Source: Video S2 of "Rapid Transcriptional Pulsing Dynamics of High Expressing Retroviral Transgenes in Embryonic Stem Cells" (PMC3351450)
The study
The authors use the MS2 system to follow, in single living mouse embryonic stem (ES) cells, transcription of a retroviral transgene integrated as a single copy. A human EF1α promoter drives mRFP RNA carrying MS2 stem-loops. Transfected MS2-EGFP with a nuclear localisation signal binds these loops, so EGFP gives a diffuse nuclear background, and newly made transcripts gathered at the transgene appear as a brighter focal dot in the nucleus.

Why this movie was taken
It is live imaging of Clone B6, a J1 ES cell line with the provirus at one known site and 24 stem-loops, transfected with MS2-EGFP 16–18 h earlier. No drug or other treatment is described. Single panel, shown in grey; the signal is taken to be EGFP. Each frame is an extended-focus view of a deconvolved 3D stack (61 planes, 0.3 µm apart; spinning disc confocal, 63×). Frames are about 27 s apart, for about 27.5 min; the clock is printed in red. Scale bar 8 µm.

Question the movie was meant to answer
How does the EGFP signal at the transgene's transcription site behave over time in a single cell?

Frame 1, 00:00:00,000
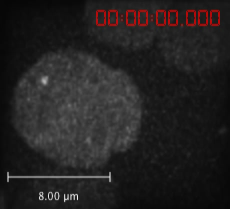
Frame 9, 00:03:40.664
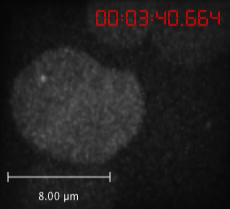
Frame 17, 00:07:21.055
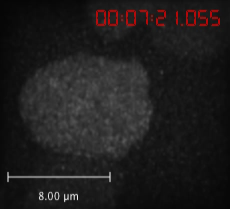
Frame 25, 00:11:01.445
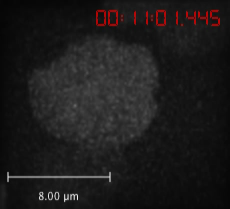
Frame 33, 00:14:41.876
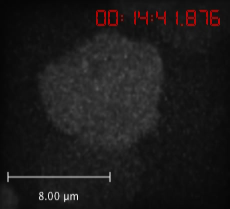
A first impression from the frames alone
One untreated locus goes from strong to weak to undetectable and back to strong output within 27 min. The MS2-EGFP focus is strong at the start and falls to half between 4:35 and 5:03. It flickers at 7:48 and has no recognisable lasting signal from 9:11 to about 14:14, apart from one speck at 10:06. Weak signal then recurs, a lasting focus forms by 19:44, and it is strong at 27:33. Diffuse reporter declines slowly and does not rise when the focus returns, so reporter supply or bleaching is a poor explanation. EF1α is usually treated as a constitutive promoter, so minutes-long gaps suggest that its steady average output hides switching in single cells. Promoter switching is inferred: the movie reports RNA held at the gene, not initiation itself.

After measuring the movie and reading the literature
A steady promoter's gene flickers on and off
In one living mouse stem cell, RNA held at a single inserted gene dims to near nothing for several minutes and then returns, which is the very result the source paper plots for this same cell.

Untested first: whether the promoter itself switched off. The movie shows RNA held at a gene, in one cell, without a DNA label or raw image planes.

A cell line carrying one retroviral gene, driven by a promoter usually thought of as always on, was filmed with a green marker that gathers on new RNA. The first reader saw the bright dot fade, nearly vanish for minutes and return. That is real. On a track that moves with the nucleus, the dot beats every random nuclear position in 11 of 11 frames up to 4:35, drops about 70% in one step, flashes at 7:48, and beats them in 0 of 16 frames from 8:16 to about 15:09. From 19:44 it does so in 14 of 18. The strong ending rests on the last frame alone.

Could the gap be a failure to see? Half-strength dots added to the gap frames were recovered 188 times in 192; weaker ones were often missed. So the drop is real, but 'off' is not proven: 5 of 16 gap frames still exceed the 95th percentile of random places, and the gap average is slightly above control tracks, though not in its deepest stretch. Reporter level falls smoothly and sharpness shows no step at the loss, so bleaching is a poor explanation. Loss from the imaged depth is unlikely but open.

Dots also fade and return in 2 of 3 other movies. In one of these, two neighbouring cells dim together, a warning that shared imaging changes can mimic pulses.

The surprise about a constitutive promoter is the paper's main finding. Figure 5 shows this very cell and plots the same loss, flashes and return. Figure 6 covers 43 cells, 58% of which pulse, with average gaps of 88 seconds. The authors also concede undetected low transcription. The nearest independent work I opened found roughly 20-minute silences at another housekeeping promoter.

Two details lie outside Figure 5. It stops at 22:02. And the returning dot has a fainter partner about 1.2-1.4 µm away, seen in 13 of 19 late frames and 0 of 11 early ones. The paper reads such pairs as sister copies after DNA replication; here that is inferred, and released RNA is not excluded. It means 'one locus' may be two copies by the end.

Verdict: observation confirmed; promoter switching plausible but indirect; already in the source paper; low interest.

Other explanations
1. Deep reduction rather than a true off state (about 45% for at least part of the gap; compatible with bursting). For: gap z 2.8, frames 12 and 15-17 z 2.6, frames 36-43 without frame 38 z 4.6. Against: z 1.1 in frames 24-31; chosen track points.
2. Focus leaving the imaged depth, or motion blur within the roughly 27 s stack (about 10%). For: nucleus deforms; streaks in frames 50 and 56. Against: 61 planes over about 18 µm, steady nuclear area in frames 1-46, texture and edge. Not excluded without raw planes.
3. Bleaching or reporter shortage (under 5%). Against: nuclear level is lower on return (43) than at loss (57-58).
4. A different object on return (about 10%). For: no DNA label. Against: intermediate specks bridge the path; the paper shows one provirus and FISH overlap in fixed cells.
5. Second late focus: sister copies (about 60%) or released RNA or a speckle (about 40%). Neither was tested.
6. Shared optical loss. For: in S1 two neighbouring cells dim together at 20-25 min and brighten again by about 27-35 min. In S2 there is no second focus-bearing cell to check this.

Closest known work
PMC3351450 (source, opened): same cell, same trace, same conclusion. Left as new: only the stretch after 22:02 and the second focus in this cell.
PMC4974459 (opened), nearest independent paper: single-copy MS2 reporter in HeLa; the POLR2A housekeeping promoter was active about 30 min and inactive about 20 min on average, with minute-scale polymerase convoys. Same kind of behaviour; different promoter and cells, with single-RNA calibration.
PMC4461400 (opened): lentiviral integrations fit two-state bursting from fixed-cell smFISH; different method, not live.
PMC6238621 (search abstract only, not opened): transcription in S phase from CMV and cyclin D1 promoters; bears only on sister copies.

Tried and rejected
- Global-peak picking: leaves the locus in the gap and lands on noise, so a nucleus-registered track was used (then).
- Reading the gap as zero: not supported.
- A global focus or exposure step at 5:03: none found. A step in nuclear level does exist at frames 58-60, and texture rises after about frame 43 (0.060-0.079), so late contrast is measured on a noisier image.
- Repeated or spliced frames: the smallest frame-to-frame difference is 2.5 grey levels, none duplicated; it jumps to 5.3-5.4 at entry to and exit from frames 58-60.
- Second focus present from the start: 0 of 11 early frames at the late offset, and no other direction gives more than 1 of 11. A pair stacked in z or closer than the main spot's width would be missed.
- First S4 track jumped to the scale bar after about frame 61; redone with a local track for frames 1-60.
- Searches for another EF1α live-bursting study found none besides the source; a limited search.

